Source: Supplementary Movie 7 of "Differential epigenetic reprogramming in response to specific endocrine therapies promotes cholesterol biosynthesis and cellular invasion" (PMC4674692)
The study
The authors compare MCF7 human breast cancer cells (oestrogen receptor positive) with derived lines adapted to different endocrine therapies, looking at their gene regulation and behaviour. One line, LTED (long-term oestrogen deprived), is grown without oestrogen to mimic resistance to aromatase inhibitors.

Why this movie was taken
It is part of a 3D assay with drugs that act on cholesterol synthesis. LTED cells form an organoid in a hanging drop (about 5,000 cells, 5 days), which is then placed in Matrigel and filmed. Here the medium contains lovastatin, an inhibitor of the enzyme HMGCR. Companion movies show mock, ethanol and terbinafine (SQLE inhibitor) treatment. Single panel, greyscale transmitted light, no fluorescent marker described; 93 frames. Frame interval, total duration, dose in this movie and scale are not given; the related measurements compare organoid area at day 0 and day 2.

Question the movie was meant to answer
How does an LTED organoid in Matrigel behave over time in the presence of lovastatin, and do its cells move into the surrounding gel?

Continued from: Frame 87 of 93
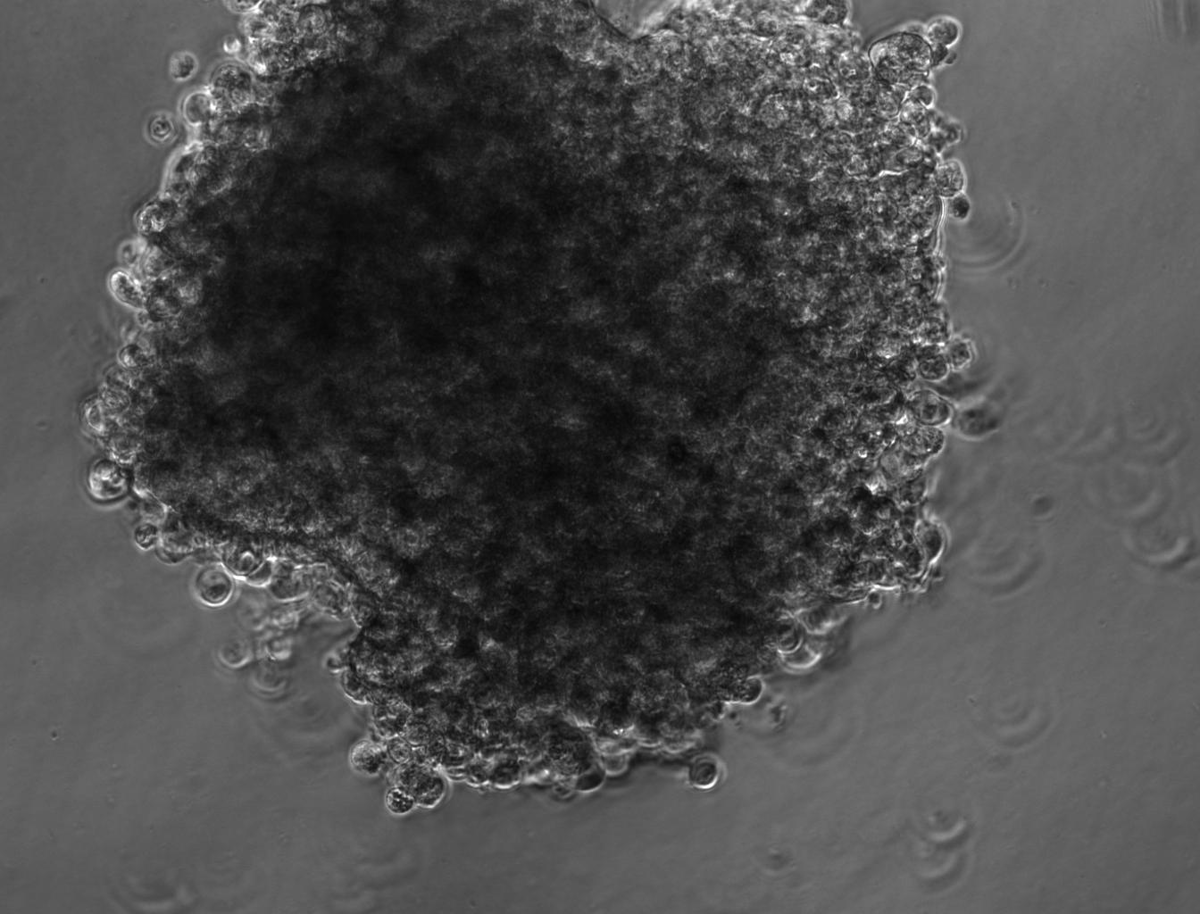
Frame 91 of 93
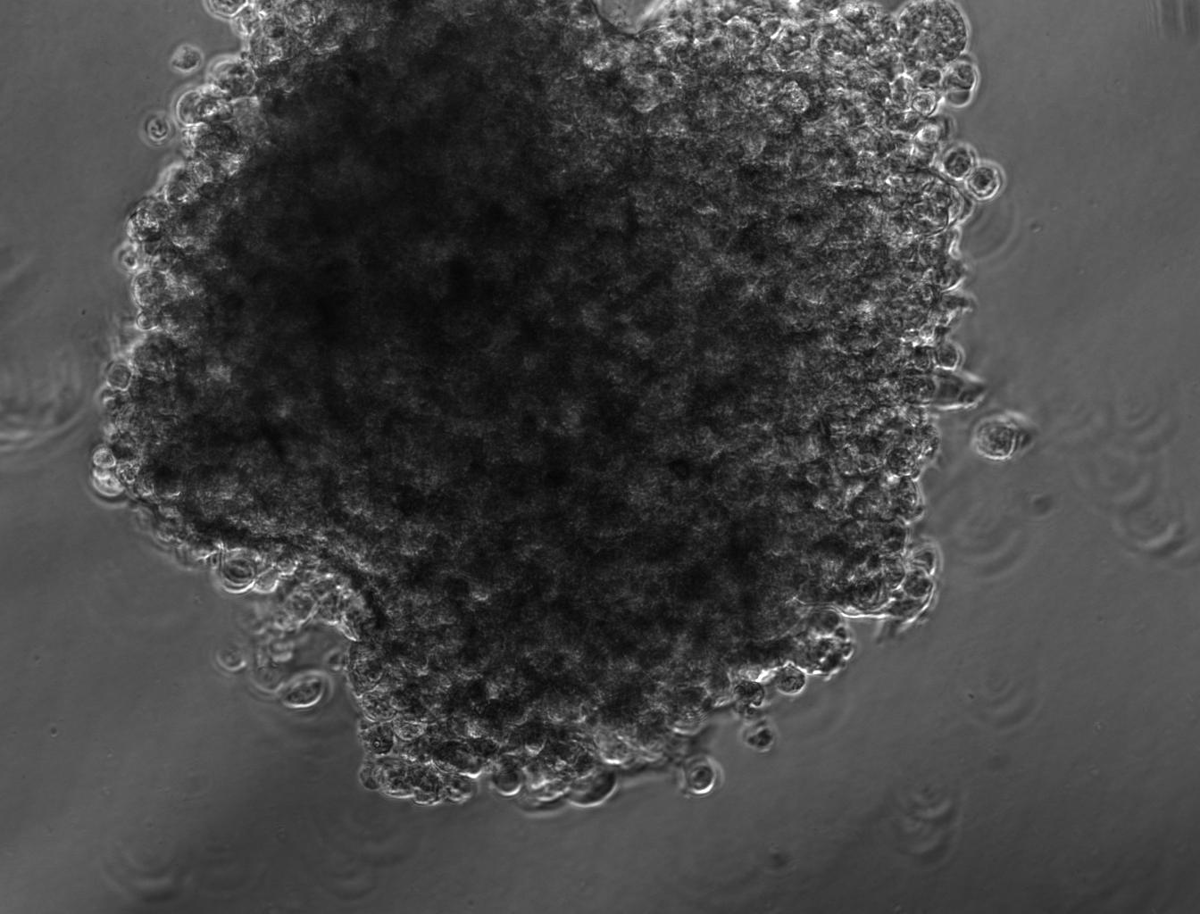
The organoid is still trading cells at its rim, but release now shows more clearly than recapture. The blurred cell beside the right flank slides outward, comes into focus by frame 89 as a lumpy oval body, and then stays about a cell diameter out. The granular cell just above it remains against the bulging rim, so contact or gel confinement may still hold that one. An oval cell also comes to stand off the lower-left hollow from about frame 88. Neither freed cell shows a sustained leading process, so loss of cadherin contact, extrusion or short amoeboid movement all fit better than mesenchymal invasion.

Below the lower-right corner, a ragged group juts out at frames 89–90, then settles into a beaded row, leaving one small dark cell outside, possibly dying. The lower-pole buds likewise merge into a compact edge, so residual adhesion and contractility probably still restrain much of the rim. A tapered projection about a cell long points out from the right flank from frame 89 and is still there; it may be a short protrusion or a stretched remnant, and it carries no followers. Overall span barely changes, and lovastatin's contribution remains unresolved.

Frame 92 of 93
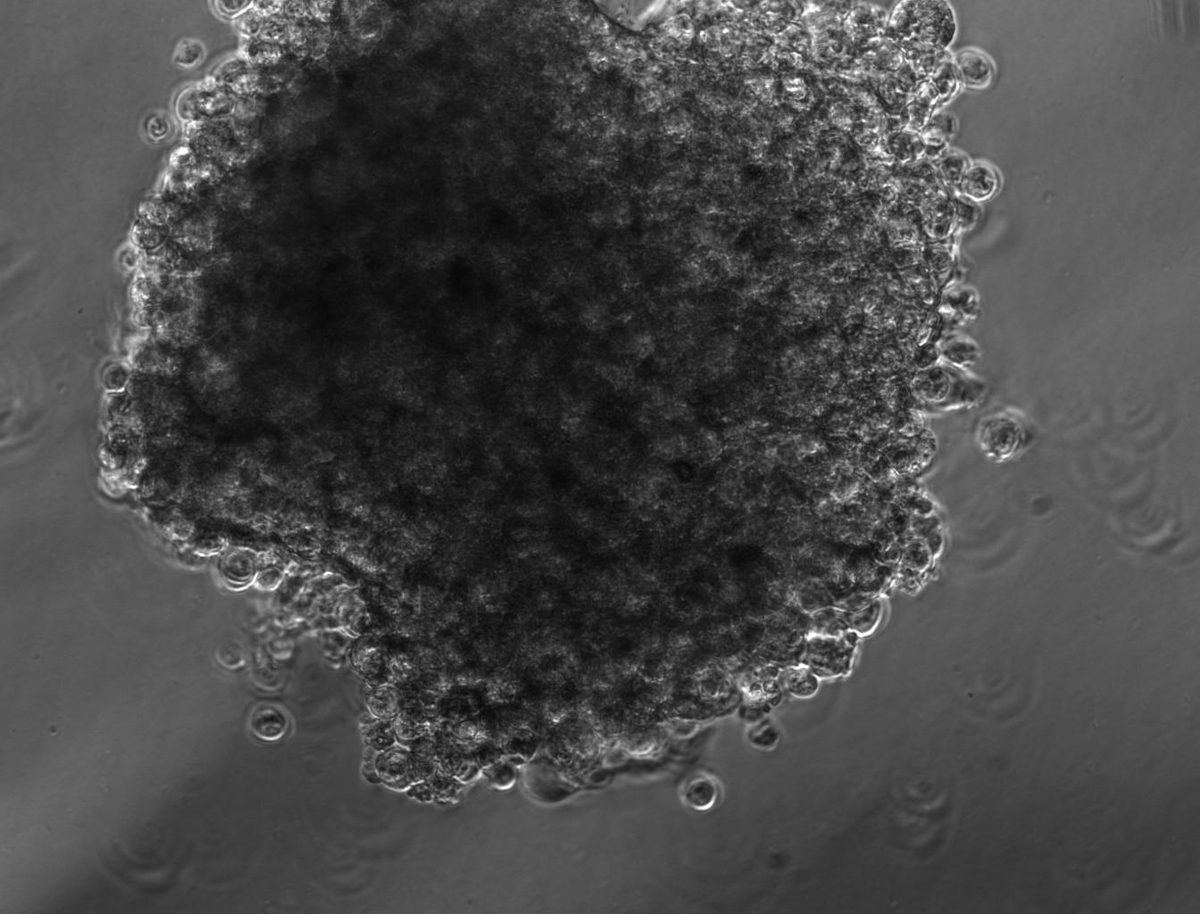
The organoid is letting single cells go at some points of its rim while closing up at others. Off the lower-left hollow, the oval cell appears to round up and shift outward by about a cell diameter in one frame, assuming it is the same cell. The round cell beyond the lower pole also moves slightly farther out. Moving as a rounded cell would fit amoeboid movement or passive displacement after cadherin contacts fail, better than integrin-based mesenchymal crawling. The lumpy oval cell off the right flank and the small dark cell stay put, so release does not by itself lead to travel.

At the lower-right corner, rounded cells fill the step in the margin and the ragged edge becomes a smoother, curved row, consistent with residual adhesion and tension. Round cells now bulge along the middle of the right flank, where the short tapered projection persists without lengthening. Overall span hardly changes and no multicellular strand forms, so there is still no sustained invasion to attribute to, or set against, lovastatin.

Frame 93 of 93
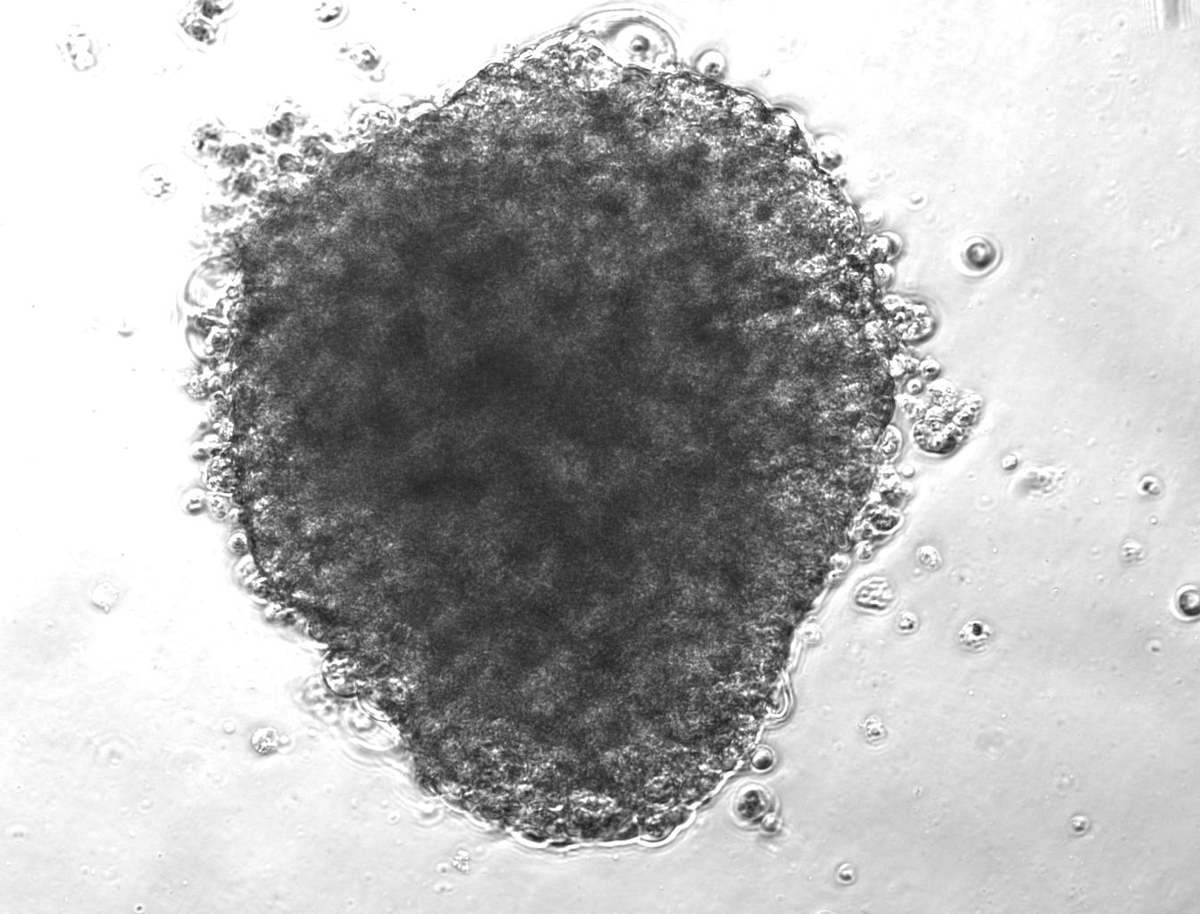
The organoid has almost certainly not changed this way: the movie returns to an image from its start. In a single frame the beaded rim is replaced by the original pear shape, the domed vesicles on the top and lower-right margin, the shoulder clump and the loose cells beyond the right flank, along with the bright starting illumination. Living tissue would not re-create those same structures together. The body is slightly taller here than in frame 1, as frame 1 was than frame 2, so this is probably a moment just before the series opened, with compaction already beginning. The ethanol movie also ends on a starting image.

The reset allows a start-to-end comparison. By frame 92 the organoid was roughly a quarter wider than at the start and covered about 30% more area, even with its upper edge out of the field; small steps between notes hid this spread. Loosened adhesion, flattening or growth could contribute, though LTED spheroids elsewhere invaded Matrigel by active movement rather than division [PMC6509342]. In lovastatin the front was blunt and rounded, with only brief or short projections. Mock and ethanol organoids also compact and then spread, but end with tapered points on their rims. One organoid per condition cannot show that lovastatin made that difference.

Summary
LTED cells form a cohesive organoid whose shape probably reflects a balance between cadherin adhesion, actomyosin tension and the resisting gel. No clock is visible, so times are frame numbers. From frames 1 to 9 the organoid compacted from a pear to a near-circle: its long axis shortened by nearly a fifth, with less change in width, and loose cells on all sides came inward, nearer ones farther, so the gel was probably drawn in. Compaction had largely stopped by about frame 13, while surface domes formed and vanished. By frame 35 the organoid was bulging outward, first on the upper flanks, pushing loose cells beyond the right flank back out, and by 47 it carried blunt multicellular lobes. From about frame 52 rim cells rounded and separated; large clear spheres swelled and ruptured (50–61). Some cells were released and some touched the rim again, while the organoid widened until, by frame 92, it was about a quarter wider than at the start and covered about 30% more area. Frame 93 is probably an out-of-sequence image from just before frame 1, not a biological reversal.

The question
In lovastatin, the organoid first compacts, then spreads outward as a lobed, beaded front (35–92), so its cells do move into space previously outside its edge. I saw no sustained strands; detached cells were mostly round or oval and stayed close (66–92), and pointed projections were brief (81) or short and alone (89–92). This is limited, blunt expansion, and active invasion by individual cells is not shown. The companion movies help. Mock and ethanol organoids also compact by roughly 18% and then spread with partly beaded rims, so neither step is a lovastatin effect, and expansion in lovastatin does not start clearly later. By frame 91 visible area had grown to about 1.6 times its minimum in lovastatin, 2.05 in mock and 1.75 in ethanol; the controls also grew tapered points, multicellular in mock. That fits partial restraint of leading protrusions, but it is one organoid per condition, the lovastatin one started larger, and all outgrow the field. Flattening, growth or extrusion of dying cells could contribute, although LTED spheroids elsewhere invaded Matrigel by active movement without division [PMC6509342]. Dose and timing are unknown.

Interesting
First, compaction precedes expansion, in the controls too. Projected area falls by roughly a fifth, so a day 0 to day 2 comparison could hide part of the later spread. Compaction with inward matrix movement also precedes invasion in MDA-MB-231 spheroids [PMC13768457]. I am confident of the shape change, less of its cause. Measure area continuously and in 3D, embed beads to map gel displacement, and add blebbistatin to test actomyosin.

Second, smooth, concave edges persist at the top and lower left between bulging lobes (52, 82). They may be tension-bearing cell sheets or places where the gel resists. The mock organoid has similar edges, so they are not a drug effect. Image E-cadherin, F-actin, phospho-myosin and laminin, then cut an edge by laser and measure recoil.

Third, the lovastatin rim lacks the tapered multicellular points seen in mock. Lost prenylation of Rho and Rac, lower membrane cholesterol, which restrains breast spheroid invasion when depleted chemically [PMC10782689], or early death could explain this; my confidence in any one is low. MCF-7 cells resist atorvastatin and simvastatin by raising HMGCR [PMC6349912], yet lovastatin can trigger their apoptosis [PMC6991643]. Score leading points in many organoids, combine nuclear tracking with a caspase or membrane-integrity dye, and test rescue with mevalonate, geranylgeranyl pyrophosphate or cholesterol, alongside vehicle.

